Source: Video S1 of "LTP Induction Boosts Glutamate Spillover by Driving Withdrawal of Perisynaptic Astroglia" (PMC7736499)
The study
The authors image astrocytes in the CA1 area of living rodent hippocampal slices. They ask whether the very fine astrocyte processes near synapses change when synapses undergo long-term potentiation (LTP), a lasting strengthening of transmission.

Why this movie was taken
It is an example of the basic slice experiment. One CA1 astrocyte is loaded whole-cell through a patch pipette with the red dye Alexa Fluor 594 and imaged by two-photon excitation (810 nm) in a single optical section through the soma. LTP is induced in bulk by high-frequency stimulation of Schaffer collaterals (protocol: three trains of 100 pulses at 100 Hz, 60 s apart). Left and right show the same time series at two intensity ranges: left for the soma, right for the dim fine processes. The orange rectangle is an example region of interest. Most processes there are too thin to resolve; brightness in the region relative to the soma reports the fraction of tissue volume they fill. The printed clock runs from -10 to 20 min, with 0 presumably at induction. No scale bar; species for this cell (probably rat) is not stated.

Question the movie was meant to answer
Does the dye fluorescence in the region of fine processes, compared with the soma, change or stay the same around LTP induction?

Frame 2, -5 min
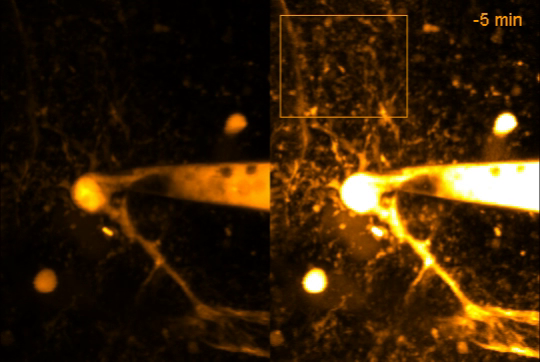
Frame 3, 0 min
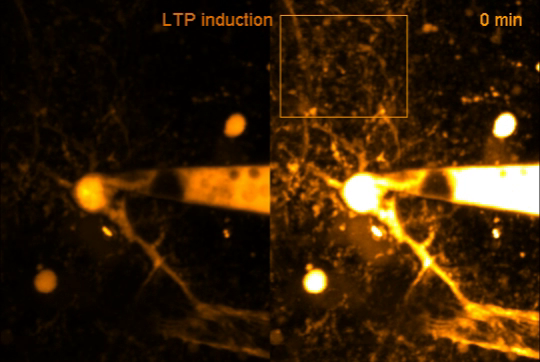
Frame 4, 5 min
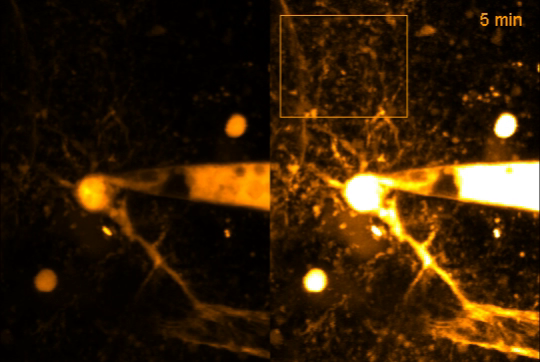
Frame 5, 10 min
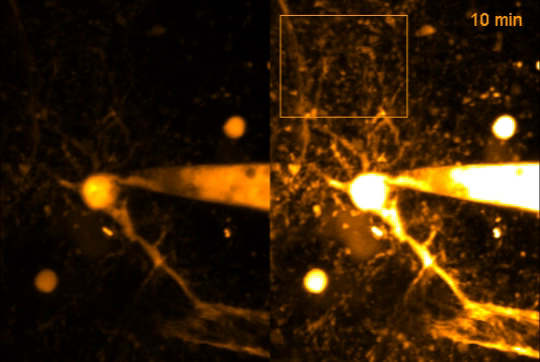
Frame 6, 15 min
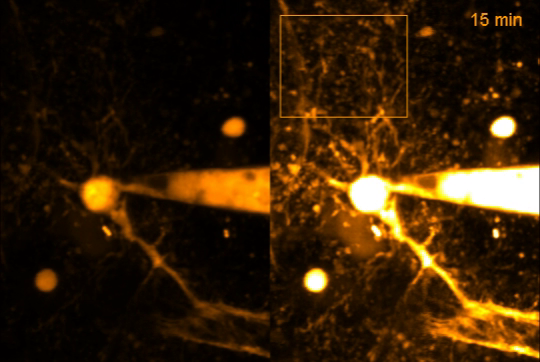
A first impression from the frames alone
The drop in the fine-process ratio is a single early step, carried mostly by visible strands rather than the unresolved mesh. Seen: relative to the soma, the region falls by about 4-6% between -5 and 0 min and then stays flat to 20 min. The loss is concentrated in the broad outer strand and the branch points, while the central mesh ends within a few per cent of baseline. Established: the method treats unresolved brightness as the tissue fraction filled by ultrathin processes, and LTP-related remodelling would be expected to build up over minutes after stimulation. Inference: in this cell the step may reflect a shift of section moving thick strands out of focus. Alternatively, a fast response may affect thicker processes more than the finest ones. A plain regional mean cannot separate these.

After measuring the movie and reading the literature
Early astrocyte dimming is probably image drift
In this one cell a small drop in fine-process brightness begins before the LTP stimulus and lies in certain places rather than only in visible strands; slow drift of the imaged plane is the likeliest cause, but it could not be tested directly.

The tests that would decide this, depth measurement and unstimulated or NMDA-receptor-blocked cells, cannot be run on these files. What follows rests on one cell and seven frames.

An astrocyte's finest processes are too thin to resolve, so the authors read their local volume from brightness relative to the soma. The first reader saw this ratio drop once, early, and mainly in visible strands.

The fall is there: the region declines to about 93-94% of its first value and stays there. It is also where described. The left strip and lower edge account for all of it; the centre is unchanged.

Two parts do not hold. First, the fall is not shown to be a step at stimulation. In the outer zone losses are 4.4%, 4.3% and 4.2% in successive intervals, the first before stimulation, and across 35 blocks no single interval differs from zero. Second, it is not shown to be strand-led. Strands chosen in frame 1 fall 16% while mesh holds; chosen in frame 7, strands hold and mesh falls 10%. That is regression to the mean in a changing image. Less biased masks leave mesh down about 3-6% and strands about 5-15%, so a modest strand excess remains possible. The clearer division is by place.

Drift of the section is the likeliest cause, at about 65%. In 16 of 17 tiles across the field, the pattern changes more in frames 1-4 than later, including before stimulation. A round body enters the plane over the same frames and follows the ratio. Against this, only one of three reference bodies behaves so: another is steady, and a bright rod fades throughout. Some tiles also keep changing later; one bottom-left tile falls from 90% to 74%. The drift may be uneven, or other causes may add to it.

The paper reports a gradual decline with a time constant near 14 min, with greatest loss where volume fraction is lowest. Its first group plot shows about 4% loss already at 0 min, but another shows little. This cell lacks the later decline; one cell does not contradict the group data and their controls. In the paper's axon movie the decline is gradual and equal in strands and mesh, though its soma is near display saturation.

A later methods paper says section depth must be carefully maintained in time-lapse work. Nothing biological is left as new. Short z-stacks every 30 s, with and without stimulation, would settle the cause.

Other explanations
1. Real LTP-driven withdrawal of fine processes, small in this cell (about 20%). For: sign and size are compatible with the early part of the group curves, which have APV and no-HFS controls; the pre-stimulus fall is not statistically distinct from zero. Against: no build-up from 5 to 20 min (paper fit .93 to .83; here .93 to .94), and central mesh unchanged.
2. Fast shrinkage of thicker processes at stimulation (about 6%). For: 4 of 5 less-biased registered whole-region mask comparisons leave strands clearly lower than mesh. Against: apparent start before stimulation; outer mesh falls nearly as much; the paper reports low-VF regions losing most (Fig. 1E).
3. Somatic normalisation error (about 4%). The soma changes by 4-5%, but raw ROI brightness also falls (28.4 to 25.2) and the pattern is regional.
4. Bleaching or dye washout (about 5%). For: the bright rod fades steadily. Against: soma and pipette stay near their starting brightness, central ROI is unchanged.
5. Display scaling: excluded as the main cause, gain constant.

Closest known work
Nearest opened: PMC7736499 (source). Same cell type, readout and protocol; it reports gradual loss strongest at low VF. This cell differs in lacking later loss.
Nearest to the explanation, opened: PMC8211899. Same VF method; states that z-positions through the soma must be carefully set and maintained for time-lapse imaging. It reports no LTP time course in the passages read.
Seen only as abstracts: PMC5256890 (drift correction for spines), PMC4173297 (EM glial coverage).
Left as new: only the measurement that this example movie shows pattern drift and lacks the later decline; no new biology.

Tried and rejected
- Masks from frames 1, 2, 3, 6, 7, mean, median, balanced and mixed, at several cuts: single-frame masks favour their own frame. Even between two baseline frames, the frame 1 mask gives strand .897 and the frame 2 mask .999.
- Background offsets 0-5: conclusions unchanged.
- Registered against fixed coordinates: same places; larger strand excess unregistered, as motion would give.
- Soma disks 6-15 px: values shift by 1-2%, up to about 5% at 15 min for the smallest disk.
- Failed frame 3 gain fit discarded.
- Reference-body test of drift: 1 of 3 bodies supports it; probability lowered.
- Tile ratios around soma and pipette (e.g. 120,120) are affected by those objects and not interpreted singly.
- mmc3 ratios not used.

